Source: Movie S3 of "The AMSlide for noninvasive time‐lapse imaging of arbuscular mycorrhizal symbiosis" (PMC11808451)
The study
The authors built a 3D-printed, coverslip-bottomed growth chamber in which intact plants and arbuscular mycorrhizal fungi can be imaged repeatedly by confocal microscopy without uprooting.

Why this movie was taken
To follow a fungal storage vesicle over days inside a living root. The root is from rice expressing eGFP-SCAMP, colonised by the fungus Rhizophagus irregularis and grown in AMSlide 1. Green is eGFP-SCAMP, a plant protein at the plasma membrane and at the plant membrane around arbuscules, so it outlines fungal structures inside root cells; the fungus itself is not labelled. Single panel, maximum intensity projections, images every 24 h for 4 days. The printed clock is in days; time points appear cross-faded and the last frame blends back to day 0. Scale bar 20 µm. No structures are labelled.

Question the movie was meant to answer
What, if anything, changes in the vesicle and the neighbouring eGFP-outlined structures from day to day?

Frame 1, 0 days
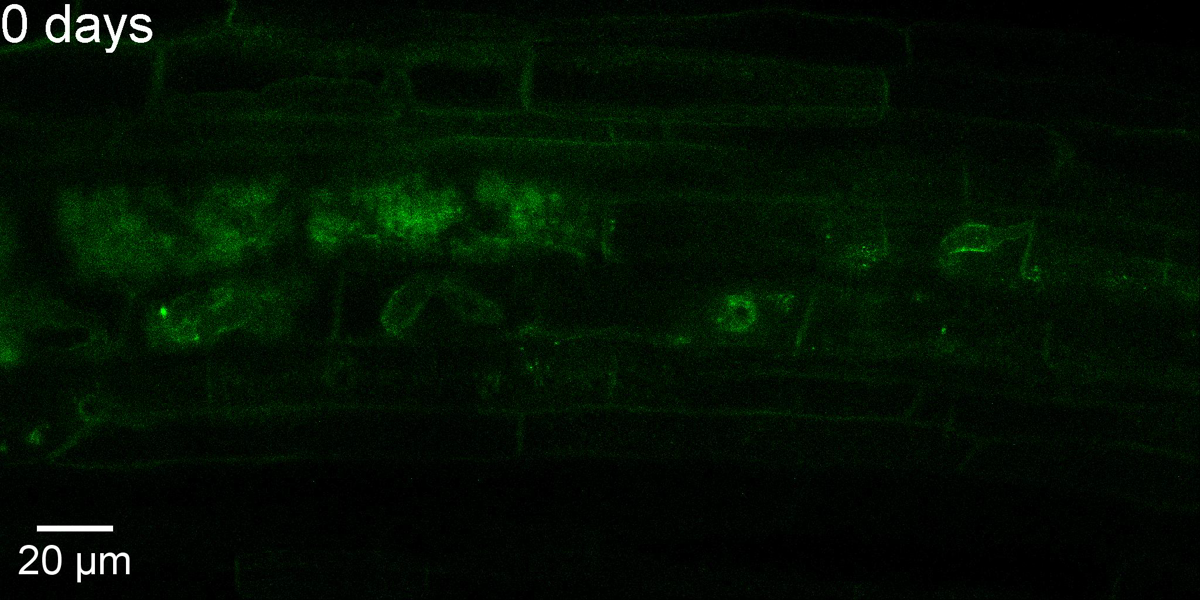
Root cortex cells of rice are hosting *Rhizophagus irregularis*, and eGFP-SCAMP shows the plant's side of that partnership. When a hypha enters a cortical cell, the host does not let it into its cytoplasm; it builds new membrane around it. Around an arbuscule's fine branches this becomes the periarbuscular membrane, where, as known from other work, the plant takes up phosphate and supplies lipids and sugars. The fungus can store surplus carbon as lipid in vesicles. Followed daily with this same marker, most rice arbuscules collapse within one to two days (PMC13282384), whereas vesicles are generally longer-lived, so daily imaging of one intact root can compare their fates.

At day 0, neighbouring cells are at different stages of colonisation. Two elongated cells in one file are largely filled by cloudy, lobed signal, as expected of well-branched arbuscules whose membrane folds are too fine to resolve. In the adjacent main file, membrane outlines smooth limbs, as expected of trunks and coarse branches before fine branching, a stage at which this marker outlines the trunk (PMC13282384). Further along the first file, a smooth pouch tapering toward a cross-wall is probably another trunk, though a small vesicle on its stalk would look similar. A ring about 10 µm across in the main file could be membrane around the host nucleus, a trunk seen end-on or a small vesicle. Bright puncta nearby may be endosomal membrane. Outer cells show only thin plasma-membrane outlines, with no obvious fungal structures.

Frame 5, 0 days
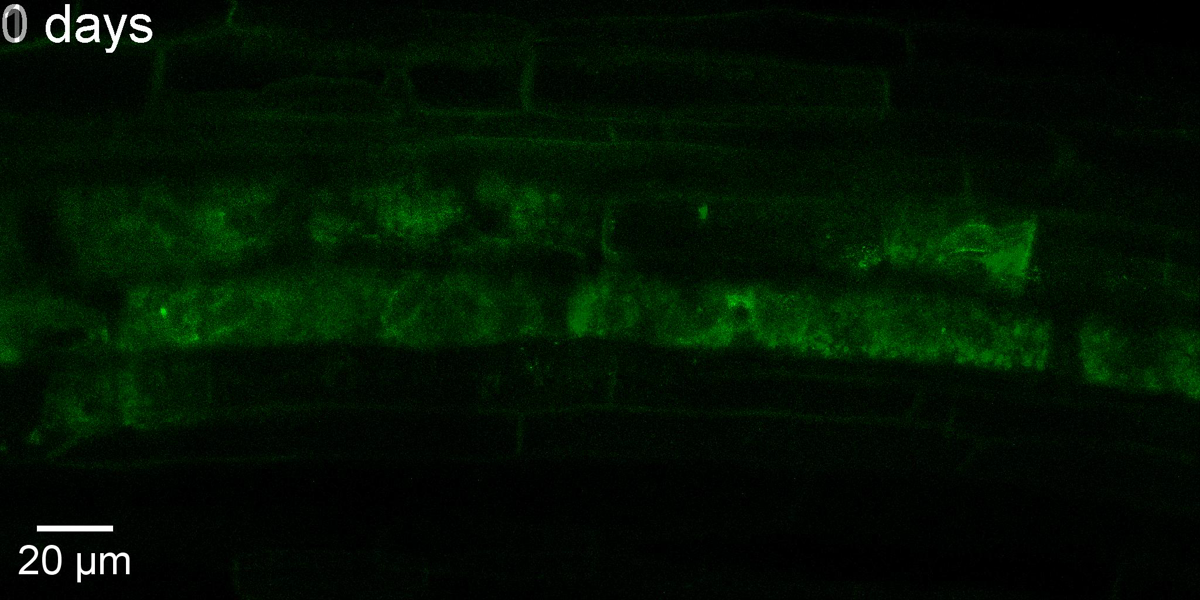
Over the first day, several cortical cells appear to gain extensive periarbuscular membrane, consistent with the fungus branching into new arbuscules along the root. In the file that held only smooth limbs and the ring, eGFP-SCAMP now fills successive cells almost end to end, with a granular edge and gaps near the cross-walls, as expected if each host cell wraps its own arbuscule. Signal also appears, more faintly, in the file on the other side of the main file from the two older arbuscules. Because this frame blends day 0 with about a third of day 1, it shows the outcome of a day, not the speed of growth, and a different imaged depth could contribute.

Filling in the same places supports reading the smooth limbs as arbuscule trunks. Signal also fills the cell around the tapering pouch, so that pouch too is probably a trunk rather than a vesicle. The older arbuscules look weaker, but the blend cannot yet show whether they are collapsing.

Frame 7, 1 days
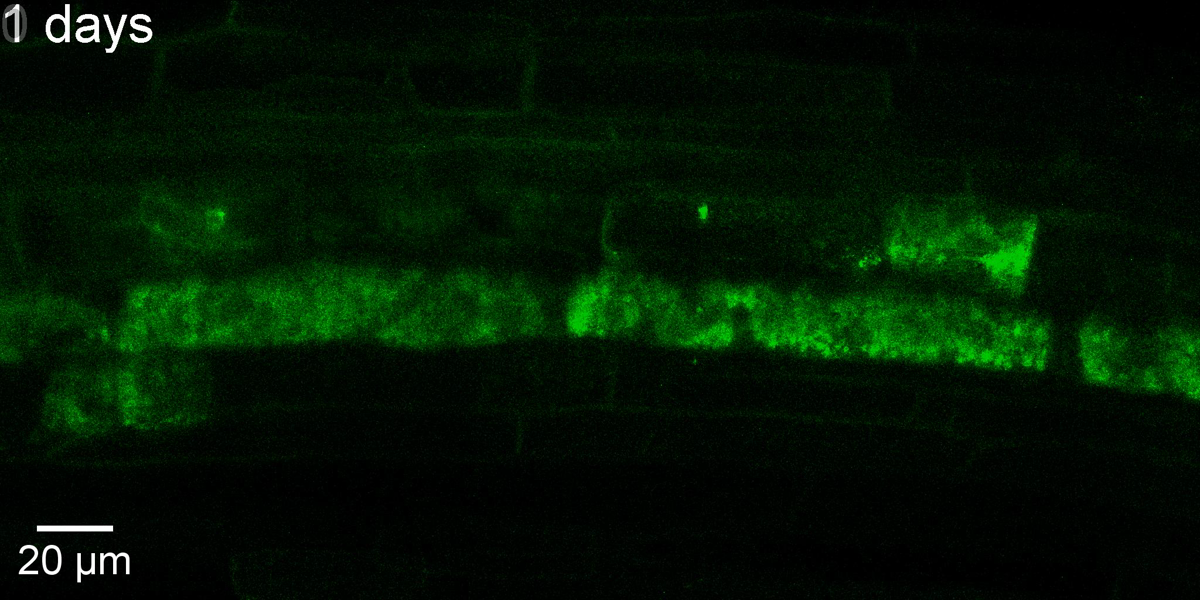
By day 1, one set of host cells has lost most of its arbuscule membrane while neighbours have built theirs up, so each cortical cell runs its own arbuscule cycle. Of the two cells that were well colonised at the start, one is now essentially empty and the other keeps only a faint oval patch beside a bright spot, probably the collapsed arbuscule. Their shared cross-wall is still outlined, suggesting the host cells survive. From other work, the plant switches on degradative enzymes in cells with ageing arbuscules and dismantles the surrounding membrane (PMC5784984); that probably happened here.

In the adjacent file, dense granular signal now fills cell after cell, three to five times brighter than a day before, and a pair of cells in the file beyond it has also gained. Plasma-membrane outlines in outer cells stay in place and dim slightly, arguing against a simple gain or large depth change.

The tapering pouch has lost its outline within a cell full of signal, densest at the cross-wall. This favours an arbuscule trunk hidden by its branches over a lasting vesicle.

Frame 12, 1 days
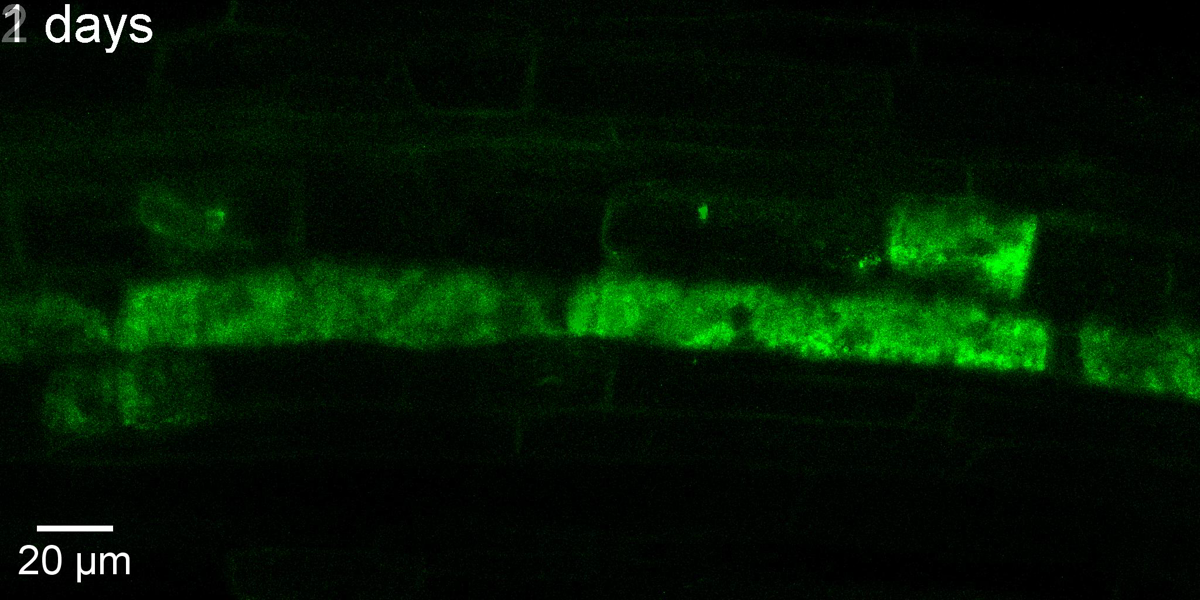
Between day 1 and day 2 some host cells in the main file appear to keep adding periarbuscular membrane. The two cells nearest the former pouch, and the pouch cell itself, brighten, as expected if fine branches become denser. The file also looks smoother and its gaps seem to fill, but this frame overlaps two days' images, so the smoothness cannot be taken as branching into the remaining space. One rounded dark area, at least 5 µm across, persists where the day 0 ring lay; it could be the host nucleus or an unlabelled hyphal trunk. No vesicle outline has reappeared in the pouch cell.

The cells that lost their arbuscules do not refill. Their hazy residue clears while compact bright spots remain, probably condensed remnants, and plasma membrane shows along a cross-wall, supporting host-cell survival.

The pair in the file on the other side dims while these main-file cells brighten, so signal is not simply rising everywhere. That could be early decline or changed depth; the full day 2 image must decide.

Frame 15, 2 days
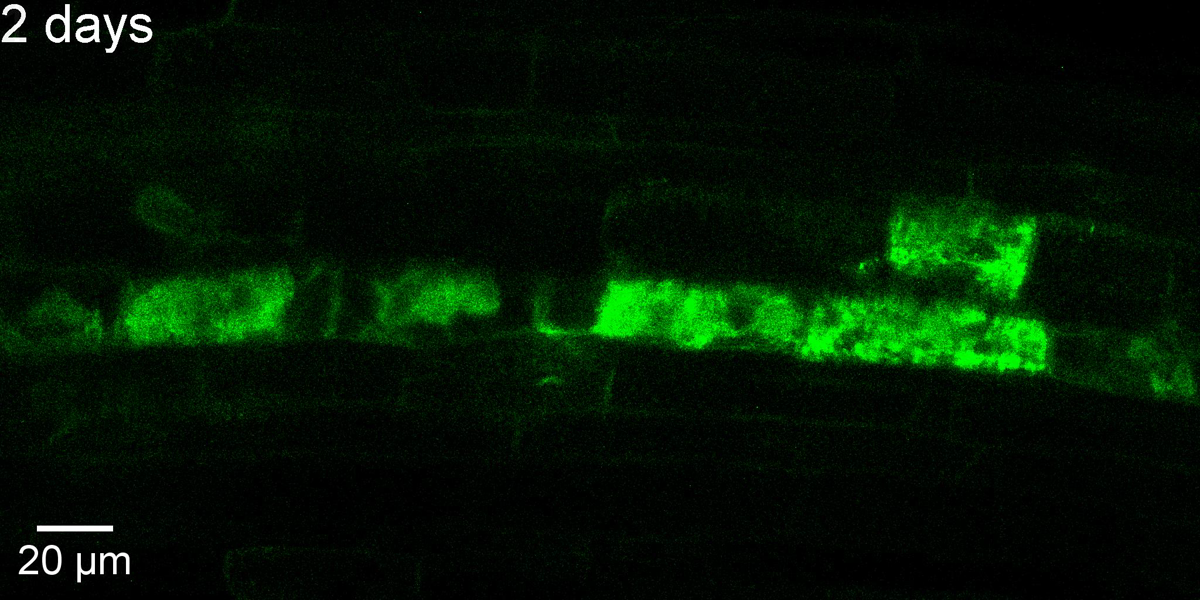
Arbuscule membrane is now being lost within the main file too, while other cells in the same file keep or intensify theirs, so adjacent host cells are out of step. In the cells toward one end, the eGFP-SCAMP signal that filled the cell has drawn back into separate, rounded masses, leaving cleared ends and exposed cross-walls; retreat from the cell boundary is the early-collapse stage described with this marker (PMC13282384). The cell at the opposite end has lost about half its signal, and the pair in the file on the other side has nearly vanished: those two cells filled and emptied within two days.

Between them, two main-file cells and the former pouch cell brighten and coarsen into clumps. This could be denser branching or early condensation. Plasma-membrane outlines do not brighten, so gain alone is unlikely, though depth may contribute.

In the cells that emptied first, compact bright spots have cleared, but a faint oval about 13 µm long persists in one of them. It lies where the remnant lay at day 1, so it is most likely the late-collapse mass of that arbuscule, still wrapped in host membrane; a small vesicle would look similar. The cell next to it in the file stays empty.

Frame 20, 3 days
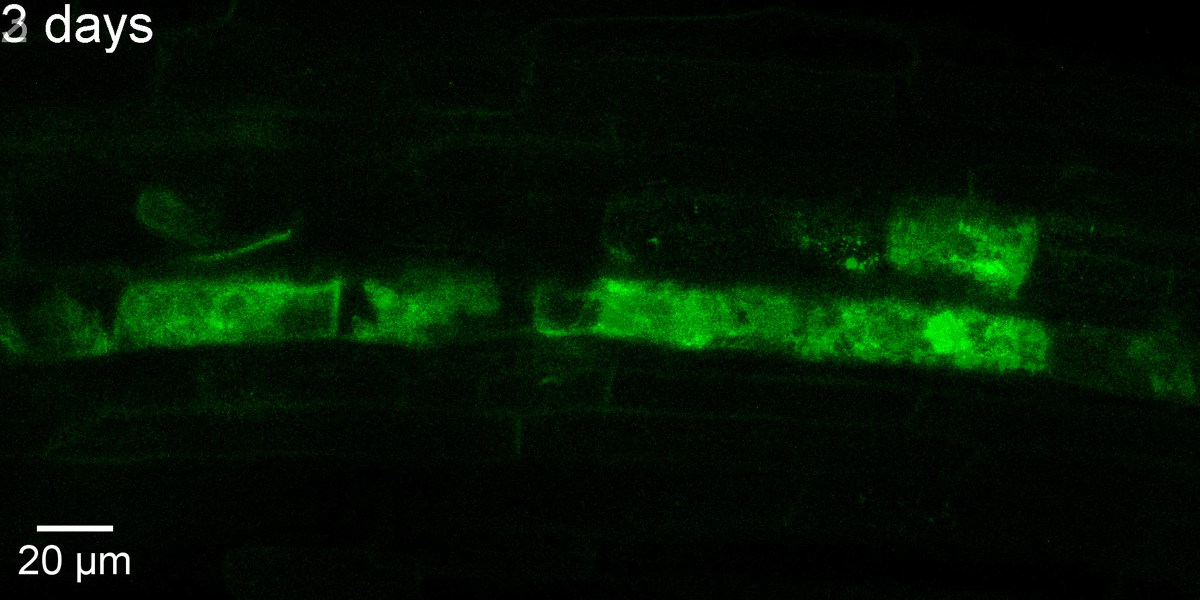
The arbuscules that were densest at day 2 now appear to be passing their peak. In the two brightest main-file cells and the former pouch cell, eGFP-SCAMP weakens and its coarse clumps soften, while one compact mass about 12 µm across brightens. Because it strengthens as the surrounding membrane fades, general dimming cannot explain it. It is probably condensed membrane around a collapsing arbuscule, which this marker is known to wrap as a single mass (PMC13282384); a vesicle would more likely appear as an outline around an unlabelled interior.

Puncta and a larger spot multiply in the cell next to the pouch cell. That cell held a few puncta from the start and has not shown an arbuscule, so they are not simply debris of its own; SCAMP spots are known from cells at late collapse, and here they may be endosomes.

The faint oval keeps its size and place, as a slowly cleared remnant could. A thin line about 27 µm long emerges beside it, running obliquely to the emptied cell's end wall; it may be plasma membrane at the cell's edge. Toward that end, one main-file cell gains a bright outline along its side and cross-wall. This is more likely host plasma membrane showing around a collapsing arbuscule than regrowth, since that labelling accompanies late collapse (PMC13282384).

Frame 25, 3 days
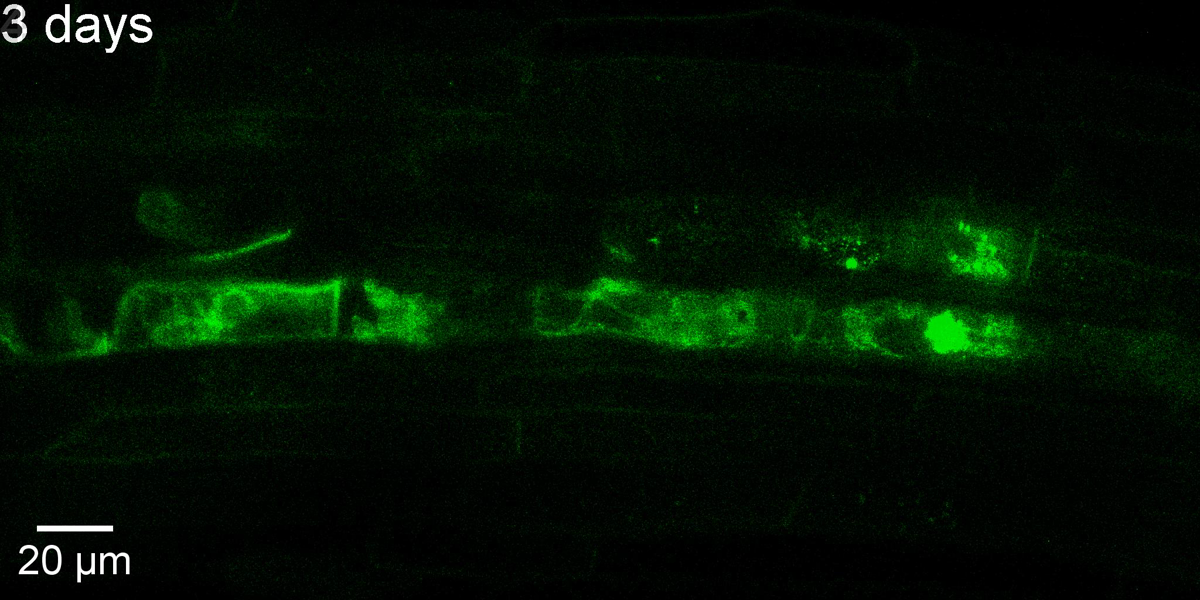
Most remaining arbuscules are now collapsing, and the host cells are clearing the membrane that enclosed them. In much of the main file, eGFP-SCAMP has shrunk to separate patches. The lobed mass stays about 12 µm across and intensely bright as the surrounding haze goes, supporting condensed arbuscule membrane. The former pouch cell's signal has contracted into a cluster of rounded clumps, while a thin line at its cross-wall persists, as expected if the host cell outlives its arbuscule.

At the other end of the file, one cell now has a partly dark interior, with bright membrane along one side and its cross-wall and an irregular arbuscule remnant inside. Its total signal has hardly changed since day 2; it has moved to the host's own plasma membrane, as known from late collapse (PMC13282384).

Beside the lobed mass, membrane partly borders a dark space about 14 µm across, most simply vacuole expanding as the arbuscule shrinks, though a vesicle is possible.

The faint oval and its neighbouring line hold steady. The line slants across the corner where the emptied cell's end wall meets the main file, so it is probably host membrane there rather than part of the oval. The emptied cell beyond that end wall still looks no darker than neighbouring cells without arbuscules.

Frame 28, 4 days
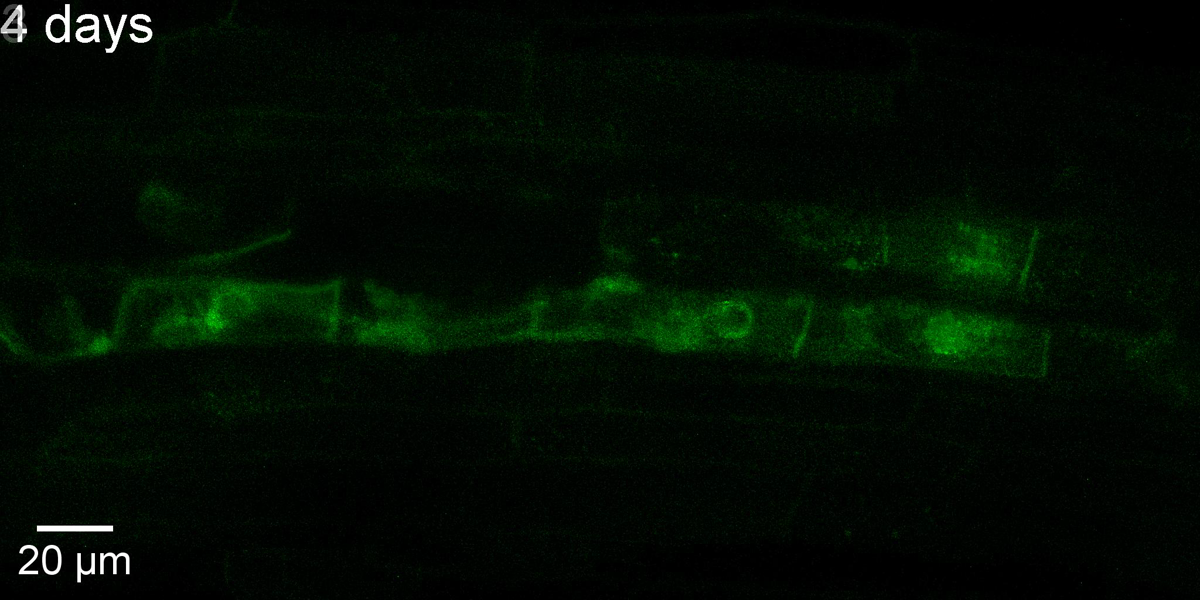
The fungus has probably expanded a large storage vesicle here while the host clears its last arbuscules. Between day 3 and day 4, a smooth spindle free of eGFP-SCAMP opens in the space of the emptied host cell on the far side of the oval's end wall. It is darker than neighbouring cells without arbuscules, and the main-file cells beside it are flattened and bow away from it. That outward pressure fits a turgid fungal body. Rice cortex also forms gas spaces when cells die (PMC7284992), but these would not be expected to squeeze their neighbours; a swollen host vacuole is harder to exclude without a fungal label. At day 3 the same space looked ordinary, so most of the visible expansion took less than a day. The line seen at day 3, now dimmer, flanks the spindle's tapered end, so it is probably host membrane pushed aside as the tip wedges past the end wall, perhaps already at day 3.

Arbuscule turnover continues. The lobed mass softens, the former pouch cell's clumps fade to haze and the puncta dim. Colonised cells lose more than half their signal while outer cells dim only slightly, so general dimming is not the cause. Cross-walls stand clear, so these hosts probably survive.

A ring about 10 µm across sharpens in a main-file cell around the dark spot seen earlier. It could be membrane around the nucleus, a trunk seen end-on or a small vesicle.

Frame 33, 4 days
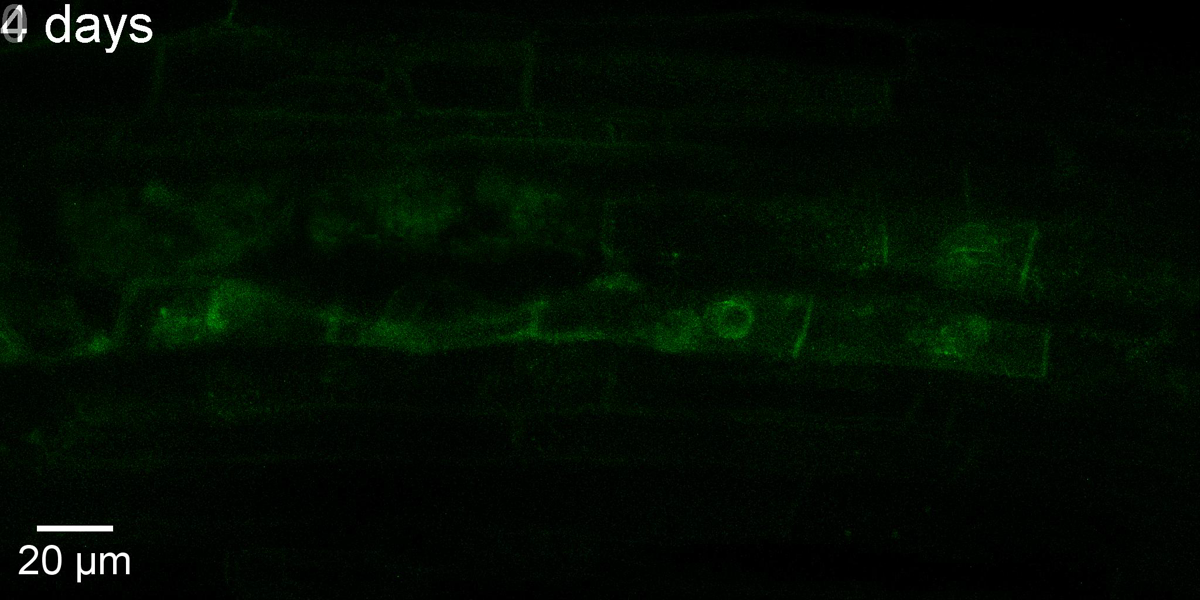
By day 4 the probable vesicle is the largest structure in this part of the root. It is spindle-shaped, about 80 µm long and 25 µm wide, with only about a third of the signal of neighbouring cells without arbuscules, as expected if an unlabelled fungal body fills most of the imaged depth. Beside it, main-file cells that were about 16 µm wide are pressed to about 9 µm, and the cross-walls between them are shortened, so the cells themselves are compressed, not merely emptied. One end narrows to a point between the first emptied cell and the main file, past the end wall. That suggests growth between cells, at least there, rather than confinement to one host cell.

The host cells have cleared most of their arbuscule membrane, leaving patches beside cross-walls that mostly persist. The oval has shrunk to a faint patch, as expected of arbuscule residue. The line beside it is much dimmer but still follows the spindle's flank.

The cloudy arbuscules now covering the spindle are not recolonisation: the movie is blending back to day 0. That overlap puts the day 0 ring in almost the same place as the crisp day 4 ring, so the ring marks something stable about 10 µm across. A host nucleus or trunk would do this; without visible enlargement it is a weaker candidate for the growing vesicle than the spindle.

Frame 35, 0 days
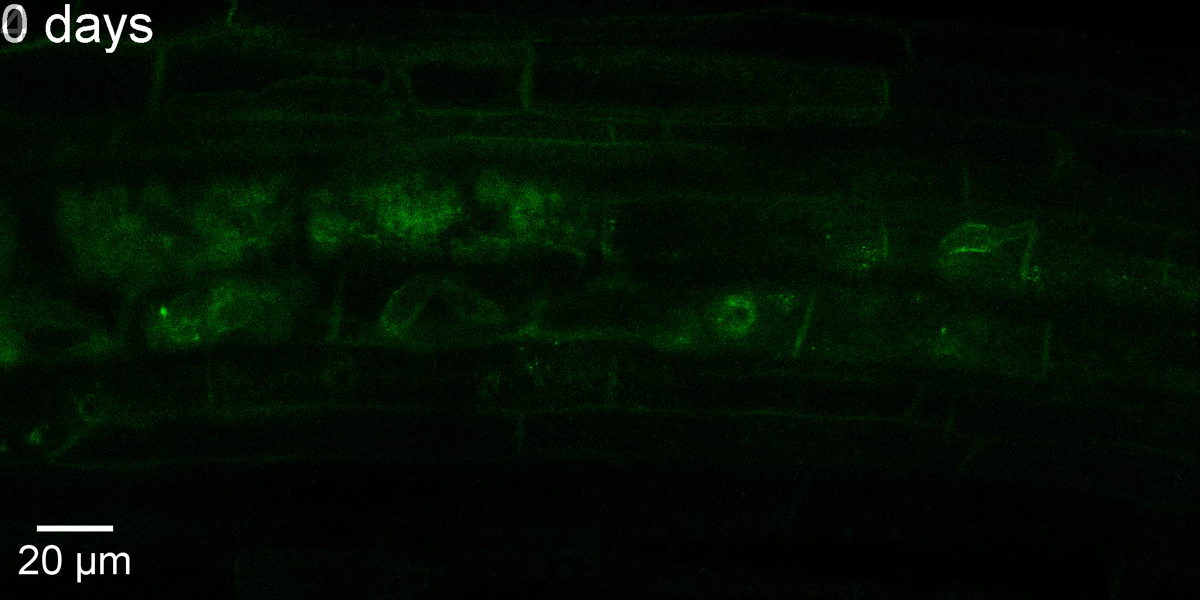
No new biology happens here: the movie has nearly returned to day 0, so the reappearing arbuscules are the starting state. Set beside day 4, they show how one patch of cortex is remodelled in four days. The two cells full of finely divided periarbuscular membrane at the start end without it, and the probable vesicle occupies the space of one of them. The fungus thus seems to replace an exchange structure with a storage structure in the same place.

In the main file, one cell begins with two smooth, diverging limbs, probably an arbuscule trunk and its coarse branches. It ends with eGFP-SCAMP in a thin band along one side, because its arbuscule has gone and because the spindle has flattened the cell itself. The pouch tapering to its cross-wall is sharp only at day 0, favouring a trunk.

The ring occupies almost the same place at both ends. Its day 0 rim is thicker and granular around a dark centre of about 4–5 µm, whereas at day 4 the rim is thinner and the interior about 6 µm. The dark spot did not widen steadily in between, being smaller at day 3 than at day 2, so this is not good evidence of growth. A nucleus with changing membrane around it, or a trunk, is more likely than a swelling vesicle.

